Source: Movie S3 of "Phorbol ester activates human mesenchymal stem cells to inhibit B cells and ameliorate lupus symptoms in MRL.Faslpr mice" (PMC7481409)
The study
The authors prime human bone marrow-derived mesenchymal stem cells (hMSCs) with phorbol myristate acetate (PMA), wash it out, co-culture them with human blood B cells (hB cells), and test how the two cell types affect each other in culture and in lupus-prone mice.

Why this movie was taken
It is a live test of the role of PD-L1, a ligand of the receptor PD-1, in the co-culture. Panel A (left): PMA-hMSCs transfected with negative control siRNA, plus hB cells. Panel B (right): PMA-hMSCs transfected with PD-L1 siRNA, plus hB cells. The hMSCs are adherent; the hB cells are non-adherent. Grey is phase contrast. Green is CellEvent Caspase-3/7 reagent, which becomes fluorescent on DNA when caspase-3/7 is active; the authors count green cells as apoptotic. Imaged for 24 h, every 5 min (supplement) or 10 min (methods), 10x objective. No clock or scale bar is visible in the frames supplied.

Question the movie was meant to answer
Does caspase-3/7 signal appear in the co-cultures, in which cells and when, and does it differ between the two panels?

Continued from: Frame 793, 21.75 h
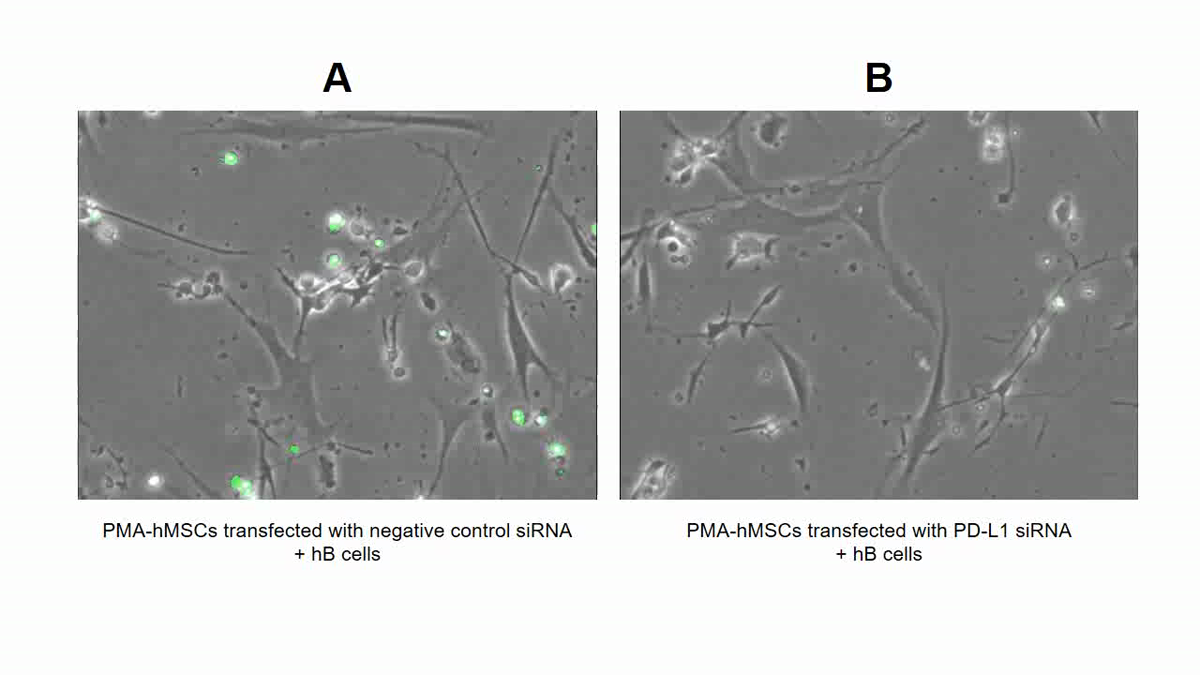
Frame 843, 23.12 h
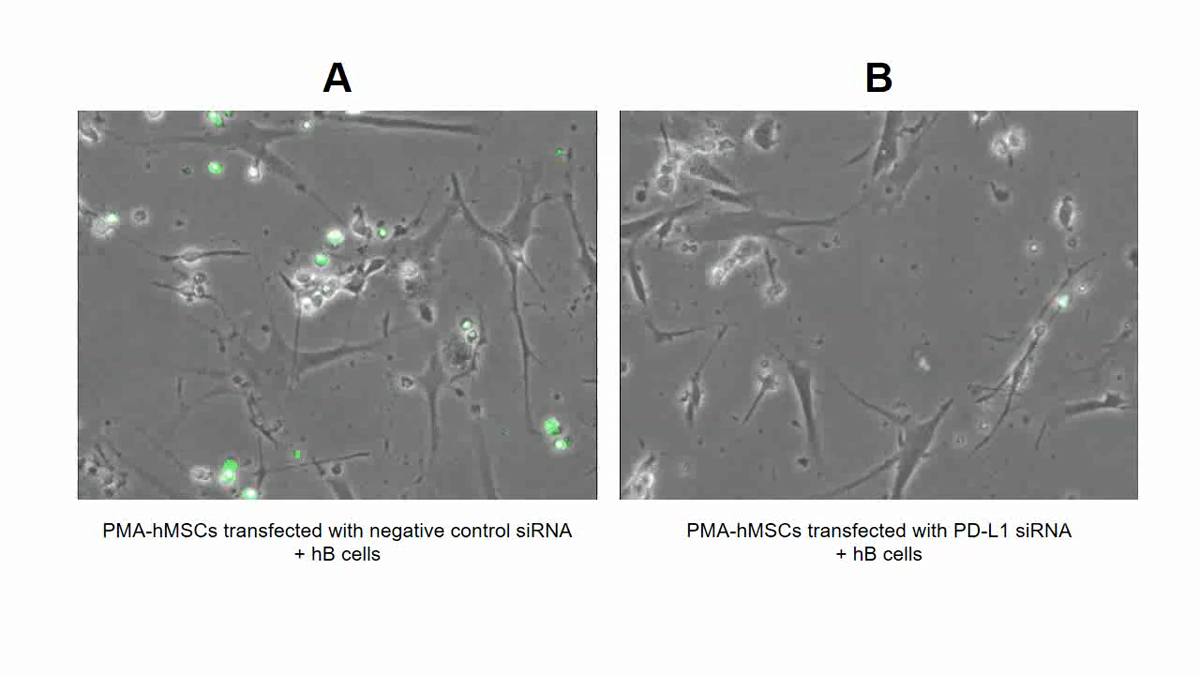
The PD-L1 siRNA dish now holds its first convincing caspase-3/7-positive cell: the refractile body on the right-hand stroma, only tentative at 21.75 h, brightens from about 22.1 h and keeps its signal to 23.12 h. Knockdown therefore does not go with complete absence of death, though the control still has many more positive bodies.

In the control dish no new activation is clear. The small positive body below the granular cell, dim at 21.75 h, shows its signal again from about 21.9 h; it is the same long-positive body, not a fresh death. It moves up that cell's edge to join the other positive round cell by 23.12 h, probably carried by adhesion to a motile cell. An unlabelled refractile cell crosses from lower right toward the central hMSC within about an hour, through rapid migration or loose drift. One member of the lower-right positive group leaves view, so export again lowers the count.

The stroma stays active and unlabelled. The control's long left-hand spindle shortens while a right-hand hMSC spreads; the knockdown arc parts by about 22.0 h and its ends withdraw, probably through adhesion release and contraction.

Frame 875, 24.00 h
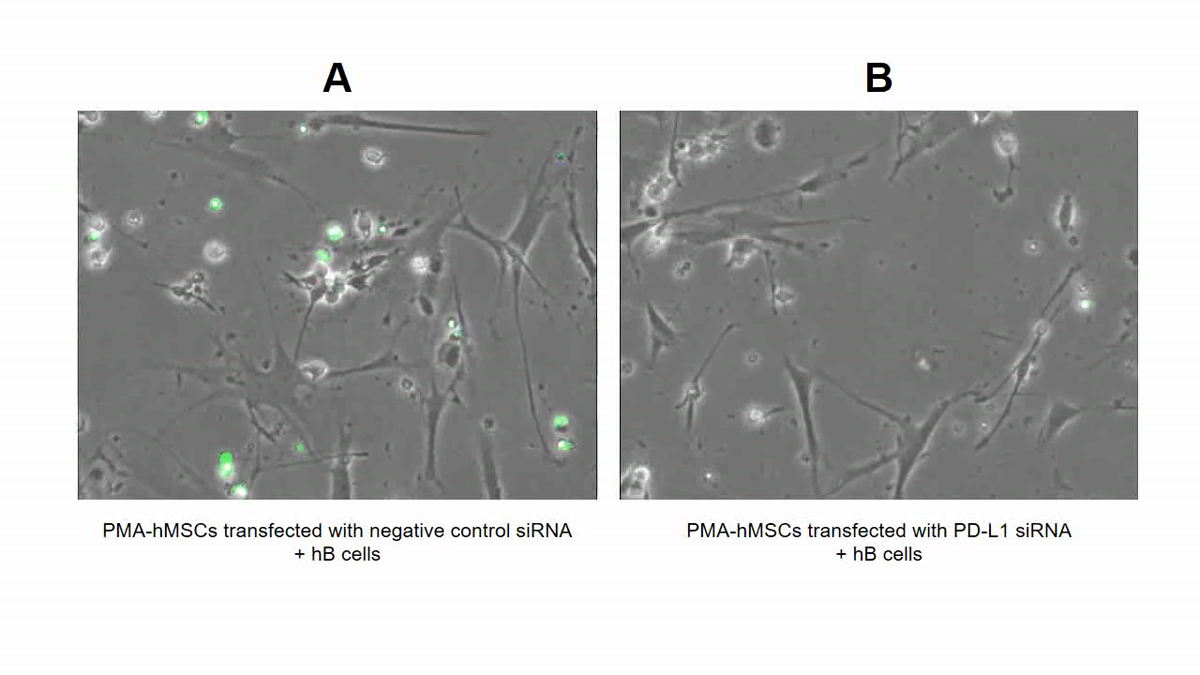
Caspase-3/7 activation shows no convincing new event in either dish as the record ends, while living cells keep moving. In the control, unlabelled refractile cells near the upper-left hMSC join by 23.56 h and travel past a positive round cell, still negative. Another round cell settles on the central hMSC by 23.26 h, tightens to a bright body by about 23.8 h, then flattens by 24.00 h without signal, so compaction can be reversible contraction. The left spindle lengthens until about 23.8 h, then vanishes as round cells appear nearby; it probably rounded up, though identities are uncertain.

In the PD-L1 siRNA dish, the one positive body leaves the stroma by 23.26 h and keeps its signal, fitting a weakly attached dying cell.

Overall, death was asynchronous and appeared mainly in round cells; spread hMSCs showed no lasting signal, apart from faint speckles in one near 19 to 20 h. The difference fits PD-L1 promoting B-cell apoptosis, but one pair of unequal fields, without visible knockdown or B-cell marker, cannot prove it.

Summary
PMA-hMSCs grip the substrate and keep spreading, stretching and retracting, while mostly round, loosely attached cells, probably hB cells, touch, leave and regroup around them. PD-L1 on the hMSCs could engage PD-1 during these contacts, though neither binding nor knockdown is visible. Neither dish shows caspase-3/7 signal at 0 h. In the control dish, a small body is positive from about 1.1 h and the first round cell clearly by 1.5 h, with roughly six signals by 4.89 h. Others follow singly, including cells near 8.5, 8.95, 11 and 14.2 h and a small body near 20.8 h, so death is asynchronous; the total positive area grows about fivefold from 5 to 24 h. Some signals are small bodies or fragments, and positive material is towed, hidden or drifts across the field edge, so counts are approximate. The PD-L1 siRNA dish has no convincing signal until one refractile body, faint from about 20.4 h, brightens near 22.1 h and stays positive to 24 h. Spread hMSCs in both dishes remain motile without lasting signal, so executioner caspase activation is selective rather than general toxicity.

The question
Yes: caspase-3/7 signal appears in both co-cultures, but very unequally. The control is negative at 0 h, positive from about 1.1 h and holds over ten signals at 24 h; the PD-L1 siRNA dish is negative at 4.89, 11.92 and 19.11 h, apart from brief faint tints too weak to count, and has one positive body at 24 h. The signal sits mainly in round cells and small bodies; one spread control hMSC is faintly speckled near 19 to 20 h, perhaps from dying material. The movie therefore answers when and whether the panels differ clearly, but which cells only partly, without a B-cell marker. It supports PD-L1 promoting hB-cell death without proving it: one pair of fields, with more round cells initially in the control.

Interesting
First, contact and death are poorly coupled in time. Round cells stay negative through an hour or more of contact, one activates near 14.2 h after about ten hours near the central hMSC, and others activate without a spread hMSC against them (8.95 and 11 h). This could mean delayed signalling, soluble factors or prior damage. The uncoupling is moderately sure, the cause unknown. Track labelled B cells individually, and compare transwells, conditioned medium and PD-1 blockade.

Second, living cells carry dying material (towing near 19.11 and 21.09 h). The round cell positive by 1.5 h is probably the body still moved about by its neighbours at 24 h. Movement together is fairly sure; adhesion is probable and uptake unproven. It could aid clearance. Test with membrane labels, confocal sections, a pH-sensitive uptake dye and annexin V blocking.

Third, compact cells cluster, round up and elongate reversibly, mostly without signal; the knockdown mass of 13.84 h had dispersed by 17.96 h. This suggests active adhesion and contractility rather than death, fairly surely, but cell identity is uncertain. Test with CD19 and myeloid markers, integrin blockade and myosin inhibition.

